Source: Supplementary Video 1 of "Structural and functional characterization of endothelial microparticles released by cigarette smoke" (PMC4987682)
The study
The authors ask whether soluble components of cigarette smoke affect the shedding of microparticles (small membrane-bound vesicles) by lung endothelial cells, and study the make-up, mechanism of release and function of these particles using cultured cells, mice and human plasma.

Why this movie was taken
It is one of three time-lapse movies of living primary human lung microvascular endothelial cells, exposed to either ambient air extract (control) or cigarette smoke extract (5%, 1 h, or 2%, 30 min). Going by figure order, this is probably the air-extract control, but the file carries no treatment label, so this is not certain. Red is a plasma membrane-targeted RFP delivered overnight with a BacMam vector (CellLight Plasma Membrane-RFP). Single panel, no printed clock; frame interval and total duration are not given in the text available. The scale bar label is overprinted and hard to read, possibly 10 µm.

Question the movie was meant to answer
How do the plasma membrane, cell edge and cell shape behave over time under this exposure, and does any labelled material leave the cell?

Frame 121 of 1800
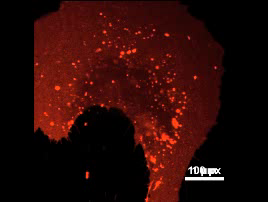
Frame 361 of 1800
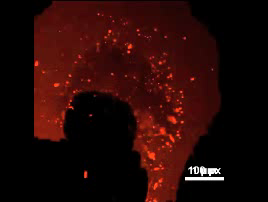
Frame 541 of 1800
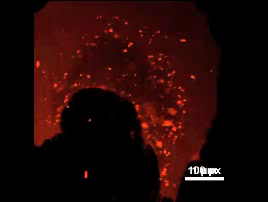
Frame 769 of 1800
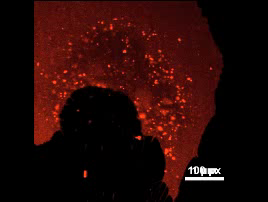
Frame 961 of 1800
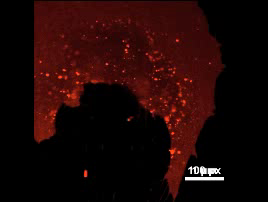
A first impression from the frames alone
The dark gap may hold an unlabelled neighbour that carries or takes up the labelled material. Seen: loose labelled pieces in the gap move independently over many acquired images. The first spot follows the crown, then moves away, then reverses; the larger remnant reverses and crosses the arc. The isolated fragment lower in the gap stays put, so field drift does not explain this. The arc also stays smoothly rounded for long stretches (356, 559, 1117). Established: BacMam delivery often leaves some cells unlabelled, and neighbouring cells can bind or engulf membrane debris. Inference: the notes call the gap cell-free, but RFP cannot show that. An unlabelled cell underneath or pressing on the arc could move the pieces, shape the concavity and later give way to the new front. Fibres fanning into the gap and the immobile fragment fit bare substrate equally well, so this is an untested alternative that changes what 'left the cell' means.

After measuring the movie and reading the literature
Shed membrane pieces may ride an unseen neighbour
Three bits of labelled membrane in the dark gap beside one lung blood-vessel cell move while a nearby mark stays put; an unlabelled neighbouring cell could be carrying them, but this red-only film cannot show whether such a cell is there, and loose or tethered debris explains the motion about as well.

The test that would settle this, transmitted light or a second dye on all cells, is not available for this movie, so the hidden-neighbour reading stays untested. What follows is one labelled cell and one gap.

A labelled lung endothelial cell, which Fig 1C identifies as the air-extract control, curves around a black gap holding small labelled pieces. All three loose pieces followed inside the arc move; the isolated mark lower in the gap stays within about 3 px after the first field shift. The first spot climbs 13 px with the retreating crown and comes back 8 px although the crown does not return. The larger remnant drifts down the right side, turns and runs up and left. For several images both go down while the right part of the labelled cell goes up, so drift is excluded. In the one pair tested, vertical steps correlate moderately (r about 0.5; p 0.016 by permutation, 0.05 by circular shift, 0.08-0.11 in shorter windows) and horizontal steps do not. That is a hint of a shared carrier, not proof.

The gap itself says nothing: black is clipped there and outside the cell alike. The round arc is uninformative too, because tension alone makes circular concave edges.

Video 2, a smoke-exposed cell, makes a hidden neighbour plausible. Raised contrast shows one faint territory, 11-13 grey beside 6-8; its edge retreats about 20 px and one bright piece travels at or near it. The enlarged inset of Fig 1D shows similar faint texture under a marked particle. In Video 3 a left-behind blob wanders under 4 px, but it is still on a fibre, so the comparison is weak.

Several measurements favour a bare gap. Fibres fan from the cell towards the remnant, its fast run coincides with local blurring of the crown, and the first spot vanishes with dimming. The labelled front later enters the gap. Another loose piece moves about 13 px in newly vacated ground.

I conclude that the observation stands; the neighbour reading cannot be decided (about 30%, against about 55% for tethered debris); uptake is unsupported. The paper passages read do not discuss it. Transfer between adjacent endothelial cells is known (PMC3946293), so even if true this would be a new case of a known kind. Its use is as a caution: in this movie, black need not mean empty.

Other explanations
1. Field drift or stage shift: rejected. The mark holds within about 2.5-3 px after frame 31 and the cell moves the other way at images 16-19. Under 2%.
2. Compression: explains the blocky speckle and some faint stationary marks in the gap, not bright spots followed over 20-30 acquired images. Under 3%.
3. Medium flow or freely floating debris: against it, slow paths with one spot near one place for over 15 images. About 10%.
4. Round arc as the imprint of a cell: weak. Circular concave edges are the normal outcome of cortical and line tension between adhesions (PMC8391736). The keyhole shape at frames 298-358 is mildly in favour of an obstacle but spans only about three images.
5. Focus change for the loss of the first spot and part of the late run: likely contributes. At frames 961-985 a dim spot near (92,117) lies about 6 px above the first spot's last place, at the same image at which the remnant moves up (by eye): shared movement or a change of plane. The disappearance should not be read as uptake.
6. The neighbour pushes the arc and later yields to the new front: not testable in this channel.

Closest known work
Nearest: PMC3946293 (opened): endothelial cells, including mouse lung microvascular cells and HUVEC, internalise VE-cadherin and other components of adjacent cells. Same: endothelial donor and neighbour. Differs: two-colour proof and junctional uptake, not loose pieces in a gap. Left as new, if true: carriage of loose shed pieces by an unlabelled neighbour in an air-extract control, in one movie.
PMC13052107 (opened): rat pulmonary endothelial vesicles are engulfed by pulmonary endothelial cells; isolated dye-labelled vesicles added back.
PMC9023195 and PMC9817827 (opened in passages): reviews saying that migrasomes left on retraction fibres can be taken up by surrounding cells.
PMC7693753 (opened): filopodial tips cleaved on retraction, and vesicle uptake, in trabecular meshwork cells.
PMC4726621 (opened): endothelial uptake of stem-cell microvesicles through phosphatidylserine.
PMC8391736 (opened): circular concave edges from tension.
PMC4987682 (source, opened in passages).

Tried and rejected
Searching the gap for faint fluorescence: gap and outside are both clipped to zero, not informative. Arc roundness as evidence of a neighbour: good fit, not diagnostic. Automatic tracking of the remnant after frame 988 jumped to the cell edge and was discarded; image 25 was also a mistrack, and lies inside the n=21 correlation, so the hand-cleaned series is the fairer one. Phase correlation on Video 3 fibres was unstable and contradicted a still blob by up to 5 px; replaced by a centroid, range 144.5-148.2, 103.8-107.7. Co-movement is modest: one pair, one axis, mainly images 14-20, circular-shift p 0.05-0.11.

